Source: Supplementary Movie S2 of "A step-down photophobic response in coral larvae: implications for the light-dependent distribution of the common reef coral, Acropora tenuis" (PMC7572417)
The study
The authors film free-swimming planula larvae of the reef-building coral Acropora tenuis, track their swimming when the intensity or wavelength of the light is changed, and use simulations to ask how such behaviour could affect where larvae gather. The larvae carry no symbiotic algae and swim using cilia.

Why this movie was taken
It is part of the basic description of how larvae swim, not one of the light-change tests. A larva was cut in two, and the aboral tip part (the end that faces forward during swimming) is viewed from its cut surface. Single panel, differential interference contrast (DIC) transmitted-light microscopy; no fluorescent marker, and no genetic or drug treatment is mentioned. Larval age, frame interval, duration and scale are not given, and no clock or scale bar is visible in the two frames checked. Many frames of the file are repeats (459 frames, about 120 distinct).

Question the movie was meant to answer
Does the isolated aboral part move, and if so, in what way and in which direction as seen from the cut surface?

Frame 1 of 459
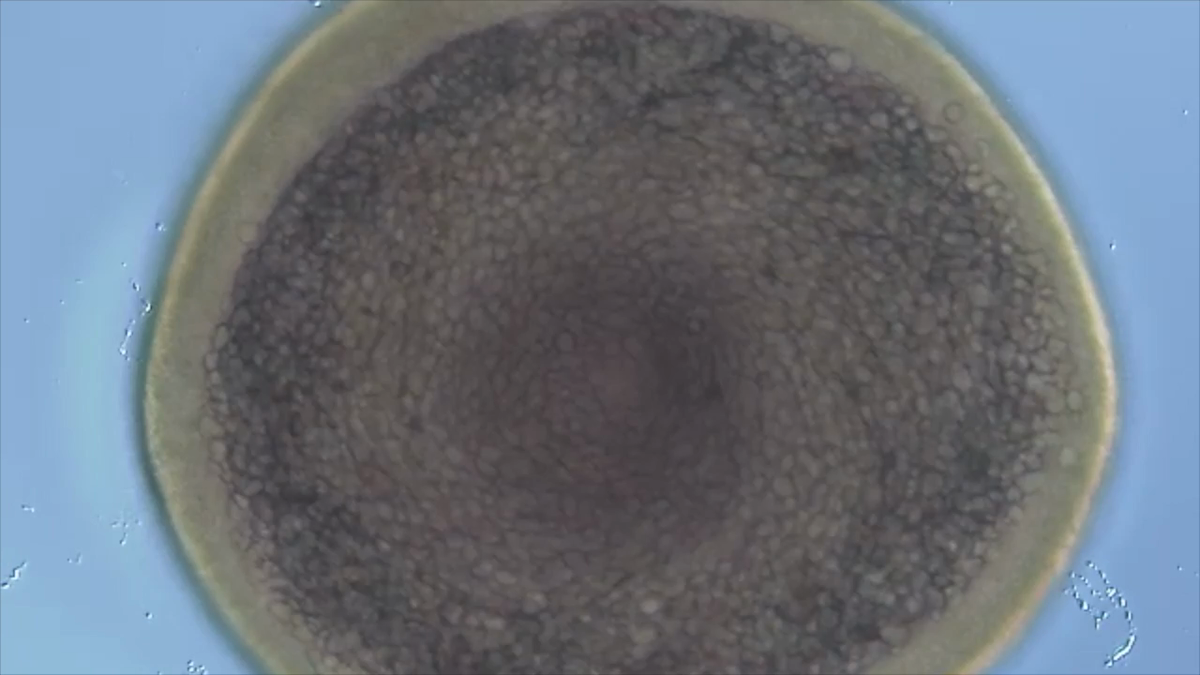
This is the front end of an *Acropora tenuis* planula, cut free from the rest of the larva and viewed into its wound. In coral planulae generally, the outer ectoderm is a columnar epithelium whose cells each bear a cilium. Coordinated beating drives the larva aboral end first, and in a related *Acropora* ciliary waves both propel and rotate it (PMC13245902). The aboral ectoderm is also rich in sensory and nerve cells. Inside, separated by thin mesoglea, lies a bulky inner mass, probably rich in the maternal lipid that feeds a larva without algae. Here it is called endoderm, though in *A. tenuis* sections a proper endodermal layer was missing under the ectoderm at 24 days and present by 67 days (PMC8270879), and the age of this larva is not given.

Cutting asks whether the aboral ectoderm can generate movement by itself, without the oral half, and whether its ciliary stroke has a consistent handedness.

The fragment looks rounded and cohesive: the ectoderm forms a smooth, pale band without visible breaks, enclosing tightly packed round bodies that are probably lipid-filled endodermal cells or globules. A few of these bodies overlie the inner edge of the band, perhaps displaced by the cut. They are arranged roughly concentrically around a darker centre, probably where the light crosses more tissue toward the tip; this could reflect the fragment's dome shape and does not establish rotation. Individual cilia are not resolved, so beating must be inferred from movement of the whole piece, which one frame cannot show.

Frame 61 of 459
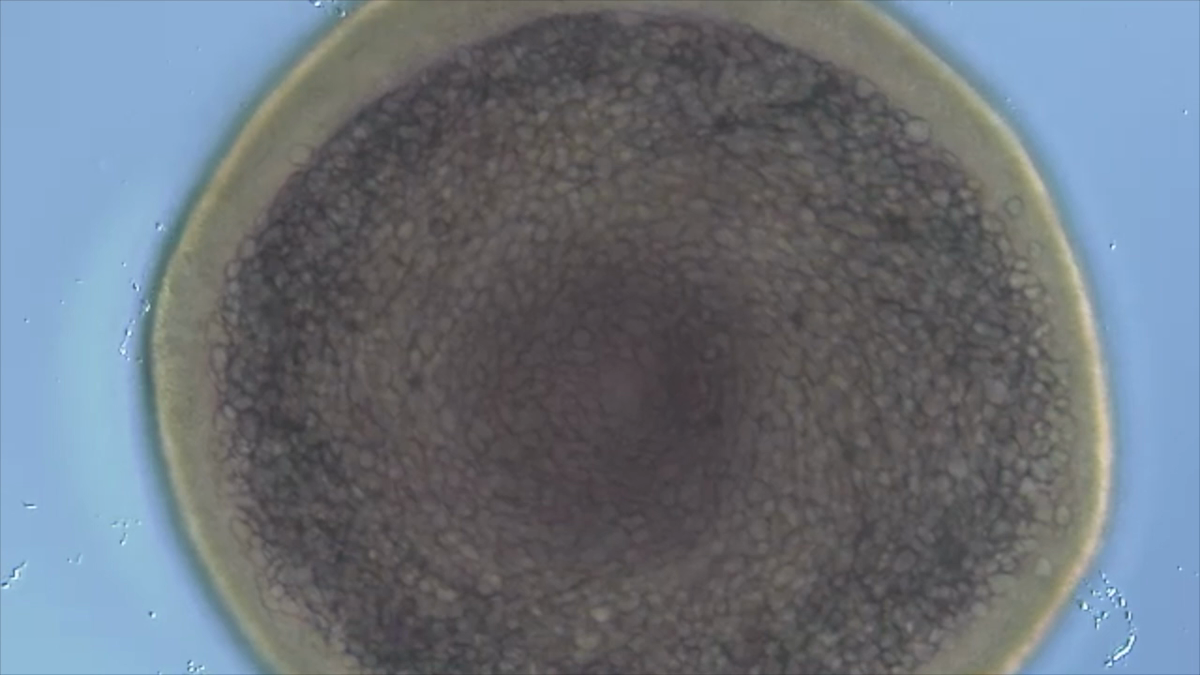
The severed aboral tip is spinning clockwise as seen from its cut surface, so it can move without the oral half. Endodermal bodies travel down one flank, up the opposite flank and across the upper edge in the matching sense, turning about 14 degrees at a fairly steady pace. Bodies near the rim and nearer the centre turn through similar angles, and the blunt bulge in the ectoderm moves with them. The tissue is therefore turning as one nearly rigid piece, rather than the endoderm churning inside a stationary ectoderm.

Debris in the surrounding water stays put, which rules out a moving stage, though not a gentle current if the debris is stuck to the glass. The likeliest driver is ectodermal cilia whose effective strokes are tilted from the body axis: pushing water counterclockwise, they would turn the tissue clockwise. In an intact larva, such a tilt would add roll to forward swimming. Muscle-like shortening seems unlikely, since the fragment barely deforms.

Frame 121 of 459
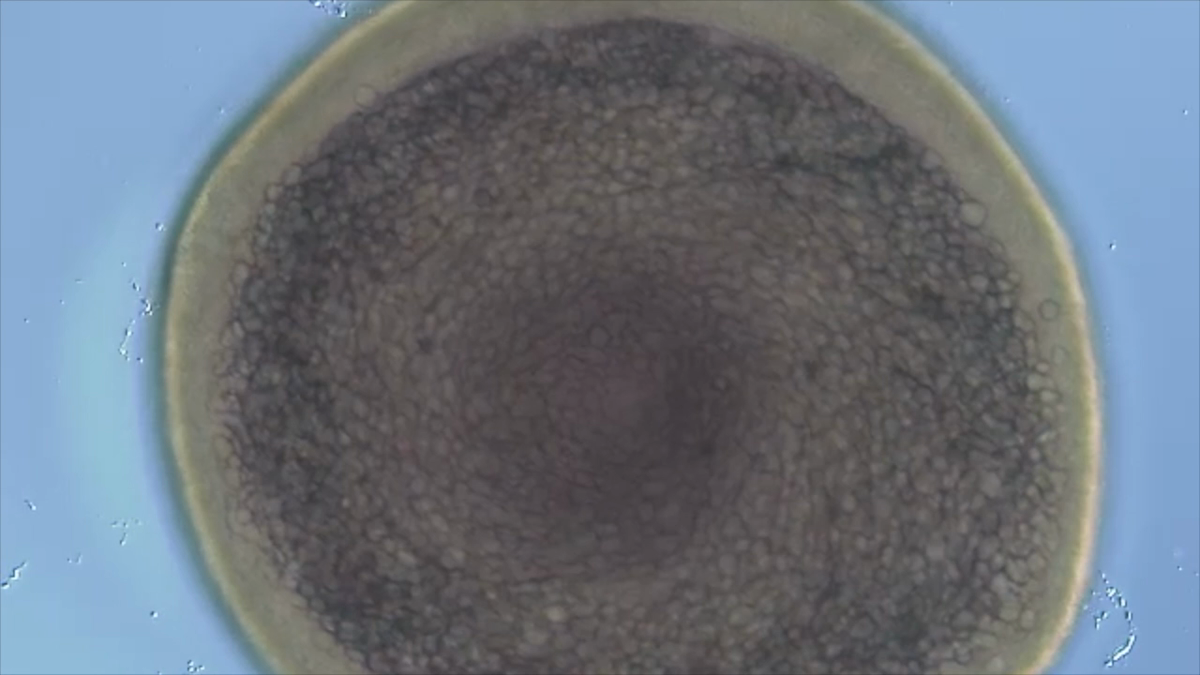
The aboral tip keeps turning clockwise without a visible pause or reversal, so its ciliary drive is sustained and has a consistent direction. Two round bodies lying over the inner edge of the ectoderm travel down the same flank, each turning about 13 degrees, only slightly less than in the previous interval. A small body near the centre turns by a similar amount, and the blunt corners of the ectoderm shift the same way, so tissue and outline still rotate together.

At the scale of a coral larva, water's viscosity should quickly stop anything that coasts. Continued spinning therefore implies continuous torque, probably from ectodermal cilia sharing a tilted stroke direction that survives loss of the oral half. The fragment turns almost on the spot; any forward thrust would point mainly along the viewing axis, away from the wound, and may be blocked by a surface. The ectoderm shows no obvious inward curling to close the wound.

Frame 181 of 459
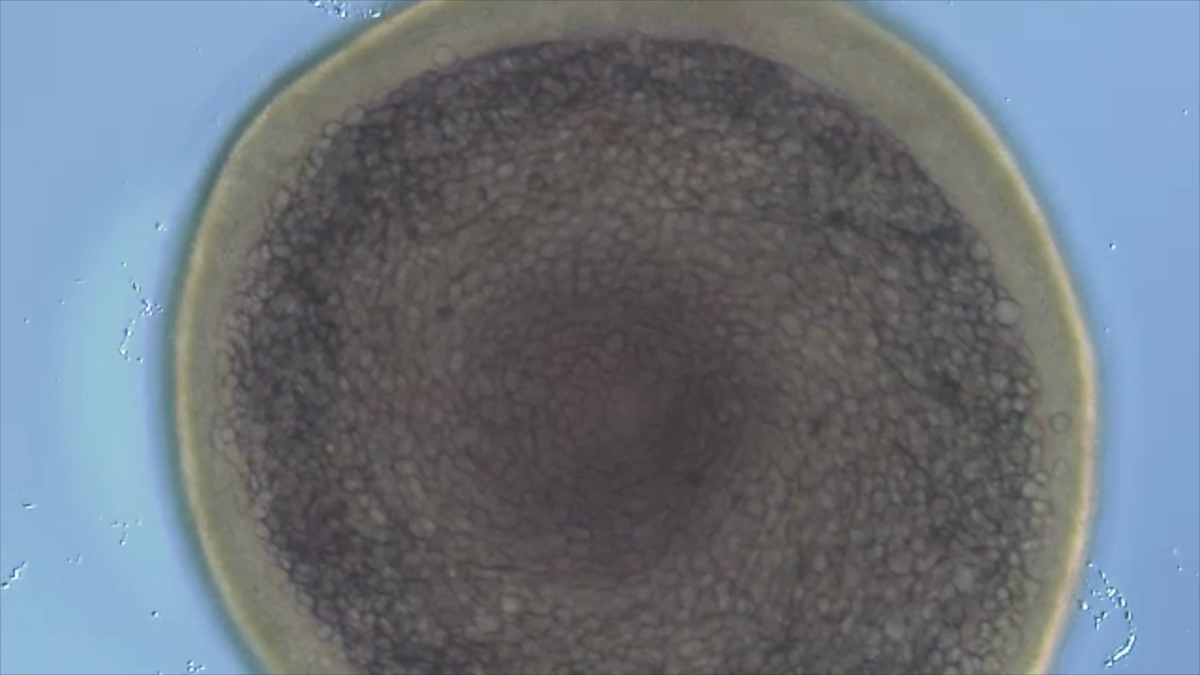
The aboral tip keeps up its clockwise spin, adding about another 13 degrees and bringing the total to about 40 degrees, roughly a ninth of a turn, with no visible pause or reversal. Two round bodies at the inner edge of the ectoderm move down one flank, while a third moves up and over from the opposite flank by a similar angle. All three keep their places relative to the ectoderm, so this layer is not slipping past the endoderm. That coupling, probably through the mesoglea, would let ectodermal cilia turn the entire mass.

The cut surface faces backward in a swimming larva, so this is clockwise seen from behind and counterclockwise seen from the front. Added to forward travel, it would give a right-handed corkscrew, provided the optics do not mirror the image. The steadiness shows that the oral half is not needed to sustain the drive; nerve cells remaining in the tip could still modulate it. The upper outline shifts slightly because an uneven fragment is turning, not contracting.

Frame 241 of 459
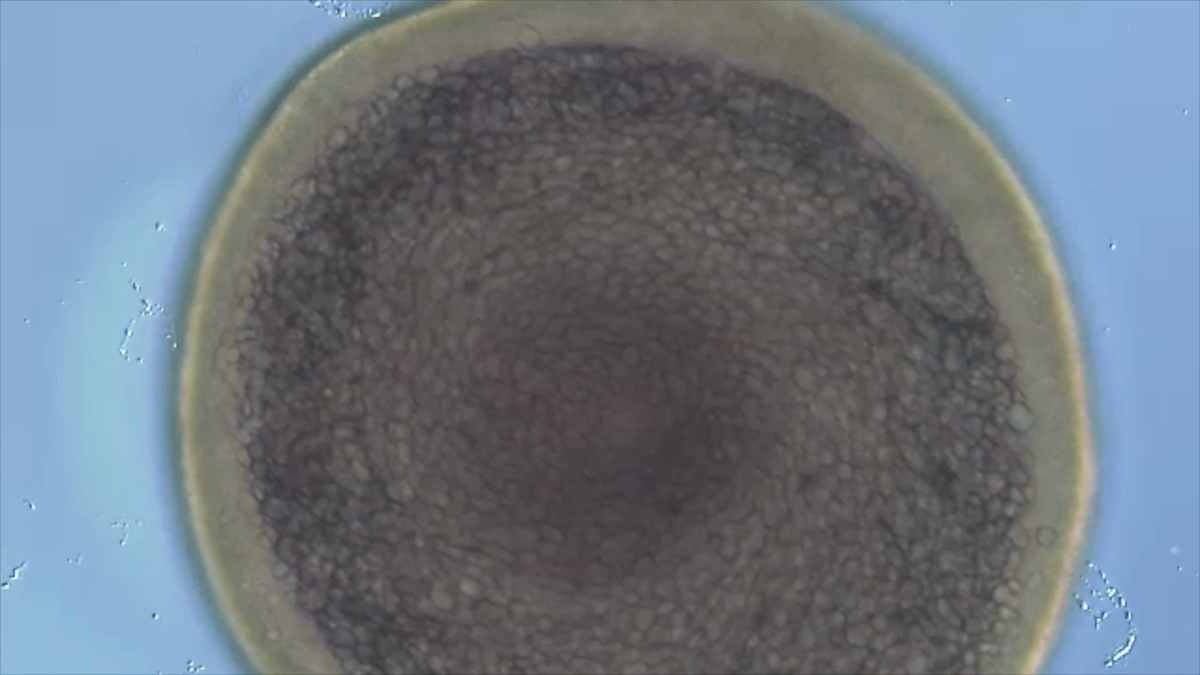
The aboral tip keeps spinning clockwise at nearly the same rate, adding about 13 degrees for a total near 53 degrees, about one seventh of a turn. Two round bodies at the inner edge of the ectoderm go on descending one flank, a third passes over the upper edge, and the blunt corner of the ectoderm moves down with them, all without a visible stall or reversal.

The fragment's outline shifts only slightly as it turns, suggesting that propulsion is spread fairly evenly around the ectoderm; a large patch of inactive cilia would tend to push a free piece sideways, although contact with the glass could hold it in place. In larvae of the jellyfish *Clytia*, planar polarity positions the basal bodies consistently along the body axis and supports directed ciliary swimming (PMC12221298). Similar alignment here, with the stroke tilted off that axis, would probably explain how the cut tip keeps one handedness without the oral half, but the cilia remain unresolved.

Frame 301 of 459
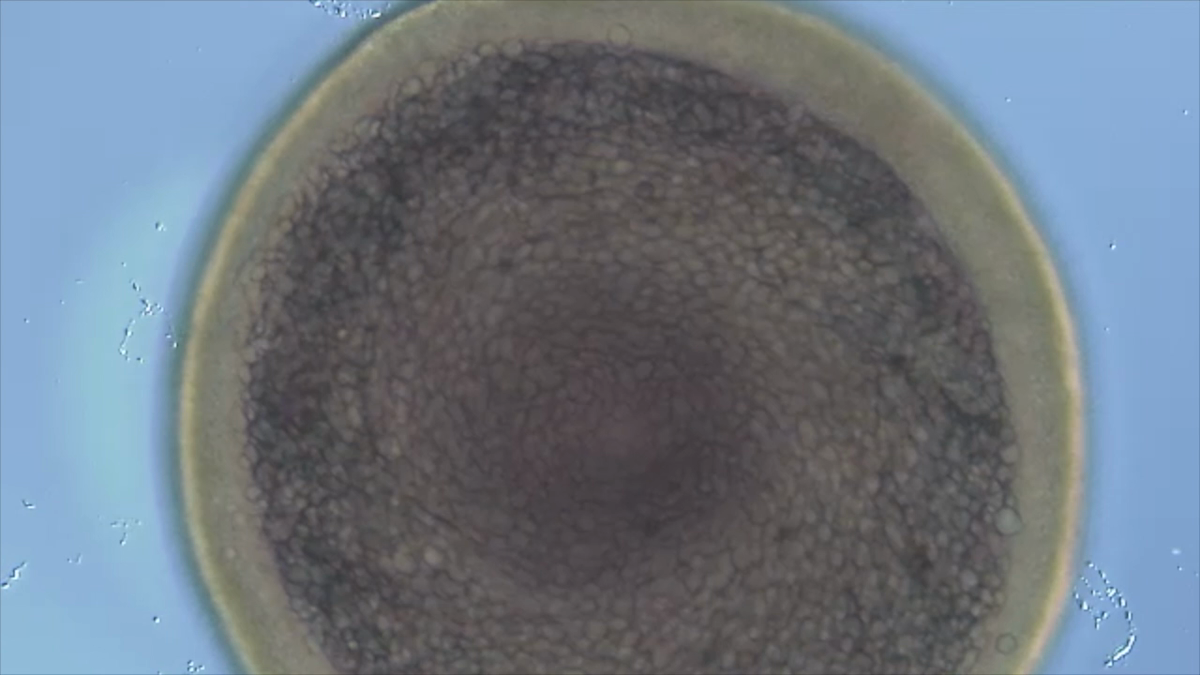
The aboral tip keeps driving itself clockwise, adding 13-14 degrees for a total of about 66 degrees, a little under a fifth of a turn, again without a visible stall or reversal. A cleft in the endoderm moves down the flank beside the ectoderm and keeps its irregular shape, as do the bodies around it. So the endoderm is carried without being obviously sheared or stirred, and its cells must hold together firmly despite the cut.

The thicker stretch of ectoderm also moves clockwise with the cleft, which suggests a lasting feature of the tissue, perhaps taller cells or a slightly oblique cut. The fragment still spins almost in place. A simple one-way current would tend to carry a free fragment along, so torque from its own cilia remains the better explanation, although a local swirl or shear is not excluded. Neither wound closure nor fatigue is evident.

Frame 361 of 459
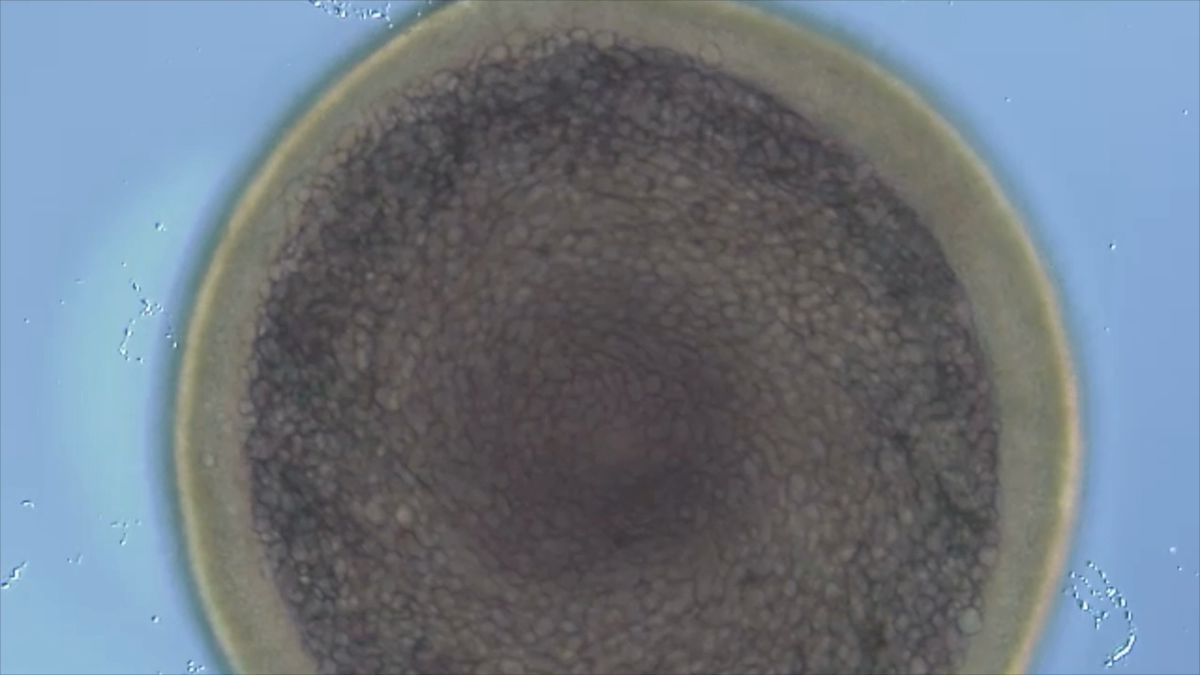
The aboral tip has now turned clockwise through about 80 degrees, just over a fifth of a turn, adding another 14 degrees at an even pace. Round bodies at the inner edge of the ectoderm pass over the upper edge and down one flank, while another in the opposite endoderm climbs by a similar angle. The cleft travels with them, its shape unchanged.

Different stretches of ectoderm have therefore faced the same surroundings without the spin noticeably speeding up or slowing. This fits a drive carried by the tissue, probably cilia around the whole circumference, though a steady swirl could also turn so round a piece evenly.

In other ciliated larvae, body roll evens out left-right propulsion errors into a helical path and can sweep light sensors around the axis. Similar roll might help an intact *Acropora* larva hold course, but this fragment cannot test that.

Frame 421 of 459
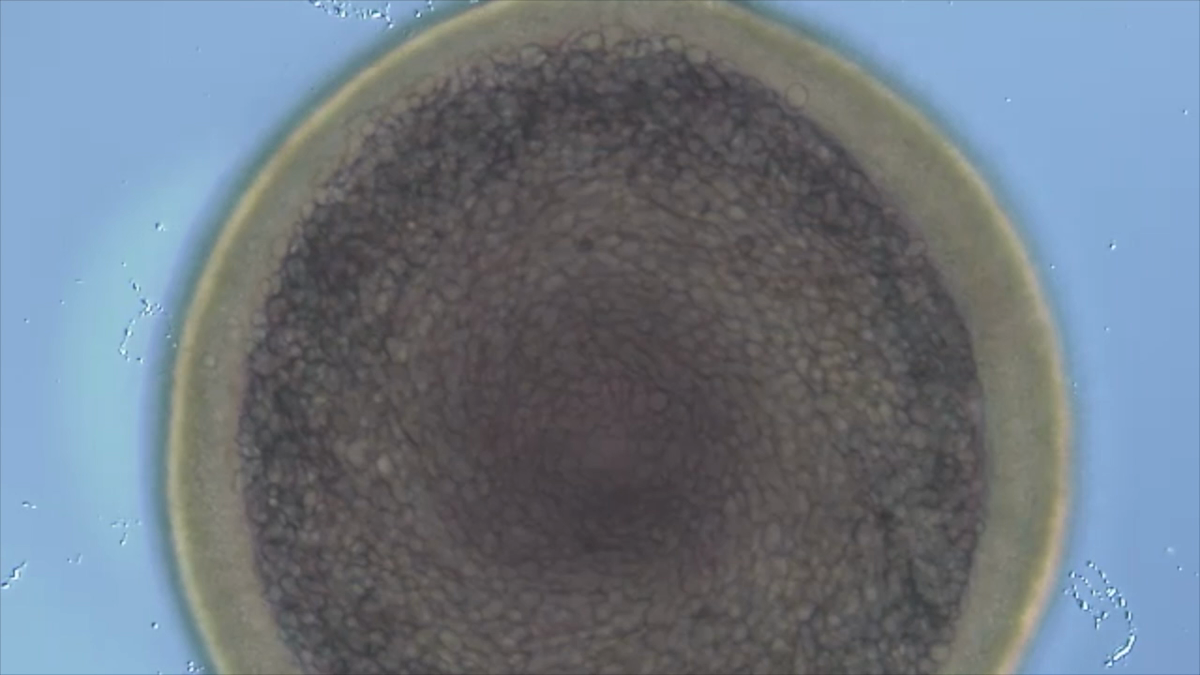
The aboral tip is still driving itself clockwise, turning another 14 degrees for a total of about 95 degrees, just past a quarter turn. A round body on the inner edge of the ectoderm passes over the upper edge, the endodermal cleft descends beside the ectoderm, and bodies on the opposite flank climb by similar angles. The exposed bodies keep their places on the wound, so they remain stuck to the tissue rather than washing off.

Both sides of the fragment shift by about 1% of its diameter in the same direction, but the point it turns about barely moves. The piece is uneven and pivots off the middle of its outline, by roughly 7% of its width, so the rim swings sideways as it turns. The tissue itself is neither drifting nor contracting, which leaves little sign of an unbalanced sideways push or a current carrying it along; contact with the glass could also hold the pivot in place.

The tip thus sustains a one-handed spin without the oral half, with no visible change in illumination to prompt it. Cilia remain the probable motor, but because they are unresolved, their stroke angle and any forward thrust stay unmeasured.

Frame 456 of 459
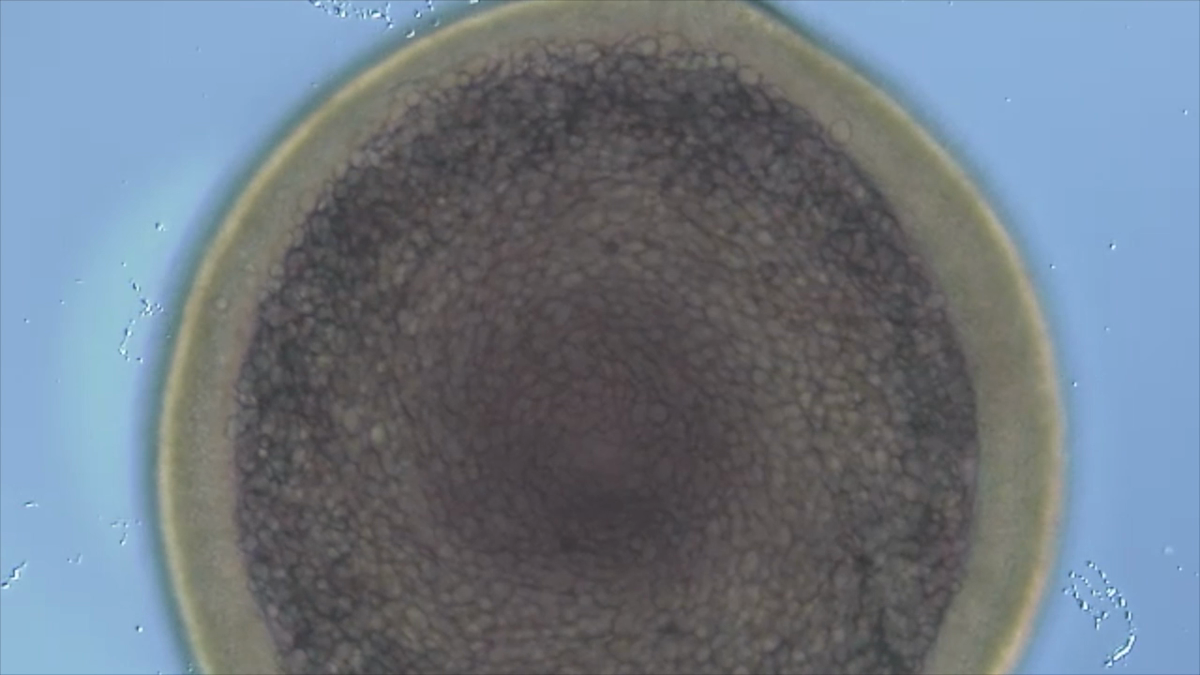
The aboral tip is still spinning clockwise at the end of the movie, turning another 8-9 degrees. That is a smaller step only because this interval is shorter: the rate matches the earlier ones, and the total is now about 103 degrees, roughly 0.3 of a turn. A round body on the inner edge of the ectoderm descends one flank, another on the ectoderm of the opposite flank climbs by a similar angle, and a small dark body near the centre passes over the top. The blunt corner of the ectoderm turns with them, so the two layers remain coupled.

Both sides shift by about another 1% of the diameter in the same direction, which again fits an uneven piece turning about an off-centre pivot, not a fragment being carried along.

The isolated tip therefore moves, clockwise from its cut surface, probably using its own ectodermal cilia. Whether the oral half spins the same way, or changes the speed in an intact larva, is not tested here.

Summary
The severed aboral tip of an *Acropora tenuis* planula keeps turning without its oral half. It turns from the first frames at a near-constant 26-28 degrees per 120 frames, varying smoothly by about a tenth, and reaches about 103 degrees, roughly 0.3 of a turn, by frame 456. No pause or reversal is visible; real speed is unknown because the timing is not given.

Ectoderm and endoderm turn together, almost rigidly: angular speed is the same from near the centre to the rim within about 3%, and the endoderm's net stretch stays below 1%. The probable motor is the ectodermal cilia, with effective strokes tilted from the body axis; firm attachment between the layers would carry the heavy endoderm along. The cilia are not resolved here, but the study's companion movie of an intact larva shows them standing along the ectoderm, and in *A. millepora* ciliary waves both propel and rotate the larva (PMC13245902). In an intact larva, such torque would add roll to forward swimming.

The pivot stays within about 1% of the fragment's width, roughly 7% of that width away from the middle of the outline. The visible width falls about 7%, but when each outline is turned back by the tissue's own rotation, all overlie one another closely. The narrowing and sideways shift therefore come from a slightly oval, off-centre piece turning, not from contraction or drift.

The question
Yes, the isolated aboral part moves: it rotates clockwise as seen from its cut surface, nearly on the spot. The movie answers this clearly. One body at the ectoderm's inner edge passes over the upper edge and starts down the opposite flank across frames 121, 241, 361 and 456, while another descends that flank from frame 1 to 241. A small body near the centre turns the same way, and most debris outside stays fixed.

The cause is answered only partly, since cilia are unresolved. A carrying swirl looks unlikely: a few debris pieces that do shift creep by no more than about 3% of the fragment's width while the rim sweeps a distance close to nine tenths of it. They may, however, lie in slow water near the glass. Forward thrust, variation among larvae and the oral half's behaviour are not tested. Clockwise assumes an unmirrored image.

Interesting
1. The spin has one sustained handedness. Ectodermal cilia may share a planar-polarized, tilted stroke that needs no oral signal. I am confident of the spin, moderately of the mechanism. High-speed imaging, bead tracking, basal-body staining and many fragments, both aboral and oral, would test it.

2. The ectoderm is unevenly thick, and its thicker, sharply bordered stretch turns with the tissue. It could be a body-wall asymmetry or simply an oblique cut. The unevenness is clear, its origin uncertain. Serial sections of intact larvae and repeated perpendicular cuts would distinguish these.

3. The wound shows no sign of closing. The visible endoderm narrows by roughly 12% along the viewed axis, but its bodies keep their spacing to within 1%, so an oval face is turning. I am confident of this for the movie's span, whose real length is unknown. Longer imaging would show whether contraction starts later, and actomyosin inhibition would test whether it drives any closure.

